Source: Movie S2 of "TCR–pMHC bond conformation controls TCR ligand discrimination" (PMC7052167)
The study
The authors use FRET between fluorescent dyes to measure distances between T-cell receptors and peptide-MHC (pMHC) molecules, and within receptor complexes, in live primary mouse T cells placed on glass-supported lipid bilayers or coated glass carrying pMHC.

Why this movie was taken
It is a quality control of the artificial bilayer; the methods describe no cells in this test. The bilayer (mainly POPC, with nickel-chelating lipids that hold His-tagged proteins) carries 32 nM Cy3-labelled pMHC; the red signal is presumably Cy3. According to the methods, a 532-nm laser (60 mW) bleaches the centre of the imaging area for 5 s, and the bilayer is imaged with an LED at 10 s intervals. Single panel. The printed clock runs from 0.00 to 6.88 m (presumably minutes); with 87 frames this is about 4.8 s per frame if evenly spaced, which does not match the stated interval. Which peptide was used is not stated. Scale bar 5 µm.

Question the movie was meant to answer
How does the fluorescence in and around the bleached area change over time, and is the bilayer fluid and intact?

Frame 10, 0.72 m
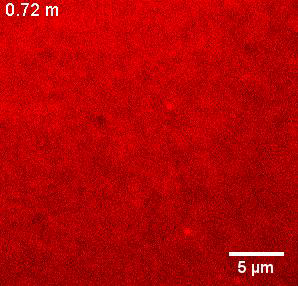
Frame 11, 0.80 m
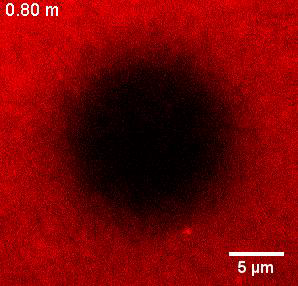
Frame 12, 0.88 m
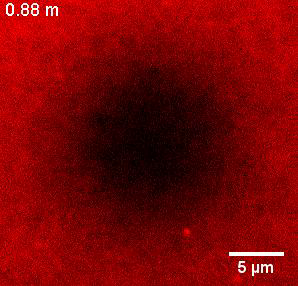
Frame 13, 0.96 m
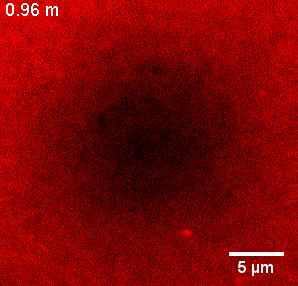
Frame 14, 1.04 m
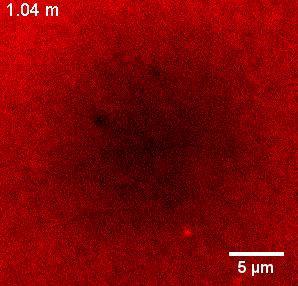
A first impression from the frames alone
Bleaching reveals small sites where pMHC may have been stuck, possibly in hidden bilayer holes. Seen: the upper site matches the surrounding coat before the pulse. It appears as a dark spot within about 5-10 s after the pulse and never refills. The left spot is faint before the pulse and clearly deeper after it; the notes put it at about 70% of its surroundings before and 50% after. The third spot, outside the disc, shows no clear change. Established: a patch of bleached fluid membrane this small should refill within seconds when the coat around it exchanges over many micrometres. Inference: before the pulse these sites carried immobile Cy3-pMHC, which was bleached and not replaced. One specific possibility is a hole in the bilayer where pMHC stuck to exposed glass nearly matched the brightness of the coat and hid the hole. Even fluorescence before the bleach would then overstate how intact the bilayer is. The laser opening new pinned defects remains an alternative, especially for the upper site.

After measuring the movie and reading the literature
Bleaching unmasks a hidden blocked spot in membrane
In a test of an artificial membrane, two tiny spots in the laser-bleached disc stayed dark after mobile protein flowed back, and one of them already showed a faint bright halo before the pulse, which suggests that stuck fluorescent protein had been hiding a blocked spot there.

The test that would settle this, a lipid dye imaged before and after the pulse, was not part of the experiment, so the cause below is inferred; and everything rests on two sites in one movie.

The movie asks whether a supported bilayer carrying Cy3-pMHC is fluid. A laser blackens a disc and pMHC diffuses back. Two submicrometre spots inside the disc behave differently. Relative to its local ring, the left goes from 0.68 to 0.49 and the upper from 0.98 to 0.64; the one dark spot outside stays at 0.80 to 0.79. Against random positions the changes are z = -11, -19 and -0.6. The step comes with the pulse and holds for six minutes. Frames 65-67 have a raised black level, but a scaling change that fits the left spot gets the other two wrong.

The paper measures free pMHC at 0.60 um2/s, so an open patch of this size would refill in well under a second (inference). Mobile pMHC is kept out. Was it already kept out before the pulse, under stuck fluorescent protein, or did the laser make the gap?

The upper site is the best evidence. Before the pulse a faint halo (1.037) surrounds it, in 10 of 10 frames. I chose that annulus after seeing the profile, so I repeated the test over all annuli: no null position of 3,000 has as strong a halo, and 1 of 3,000 has as strong a halo-to-centre contrast. Fresh damage to uniform membrane would not leave this; a stuck patch overlapping a blocked spot could. Immobile bright objects do occur, and the one in the disc bleached without refilling.

Against: only 1 of 2 sites has a halo; it is lopsided; the dip inside it is not significant (z -1.3). The lost light being wider than the hole repeats the halo evidence rather than adding to it. Two of three bright objects outside the disc also changed. The left site fits laser enlargement of a visible defect, from about 0.53 to 0.71 um, equally well. Bare glass, an isolated lipid patch and a crowded cluster cannot be told apart.

I put pre-existing masking at 0.7 for the upper site and 0.5 for the left. The text and Figs 1-2 do not mention the spots; Fig. S2a was not available. Small holes in fluid bilayers (PMC9361016) and immobile pMHC at defects (PMC2253636) are known concerns; the masking is what remains as new. It is a modest warning for bilayer quality control.

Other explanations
1. Laser damage opening or enlarging defects. For: 60 mW for 5 s; only sites in the disc changed; the left site fits a hole growing from about 0.53 to 0.71 um. Against: on uniform membrane it does not predict the pre-pulse halo; but a pre-existing sticky weak spot that the laser opened fits. About 0.27 for upper, 0.45 for left.
2. An intact but isolated or crowded lipid patch with trapped or clustered pMHC. Fits the pixels as well as a hole; a variant of the main explanation that the movie cannot separate.
3. Display scaling or background. Occurs in frames 65-67, but the third spot and the failed global fit exclude it. Under 0.02.
4. Dirt in the optical path. The upper spot appears only with the pulse; under 0.02 for upper, low for left. The third spot could be dirt or exclusion, which weakens it as a control.
5. Chance change of a sticky object. Outside the disc 2 of 3 bright objects changed: one vanished after frame 40 (z -5), one rose (z +4.7; its pre-bleach value is clipped at 255). But both dark sites changed at the pulse and held; about 0.03.

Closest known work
PMC9361016 (opened, text passages), the nearest: protocol for His-tagged proteins on POPC/Ni-NTA bilayers; lists small holes in otherwise fluid bilayers as common defects, with examples beside bleached areas (its Fig. 1E, not viewed), advises BSA before protein against non-specific binding, and warns of His-protein clustering. Same: holes, sticking, clustering. Left as new: a blocked spot masked by stuck protein until bleaching, which no passage read mentions.
PMC2253636 (opened, passages): IEk pMHC on Ni-NTA bilayers; warns that monomers immobilised at bilayer defects could act as artificial dimers; checks with a lipid dye and FRAP. Same worry; no unmasking.
PMC2872981 (opened, passages): standard Ni-bilayer synapse protocol; defective bilayers only from handling. PMC12993941 (abstract only): deliberate mixed mobility.

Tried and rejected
Global black-level or gain change: rejected. Random texture: rejected, z -11 and -19. Annulus chosen after the fact: retested over all annuli, halo survives. Field-wide immobile texture: pre/late correlation alike inside and outside the disc (0.09, 0.12), none seen. Whole-disc immobile fraction: late inside/outside about 0.97, plateau not clearly reached, not interpretable. Immobile pMHC in Movie S1: long-lived loci only at panel and scale-bar edges; about 3 s, no positive control, so no test. Literature: 9 searches run, a tenth refused.

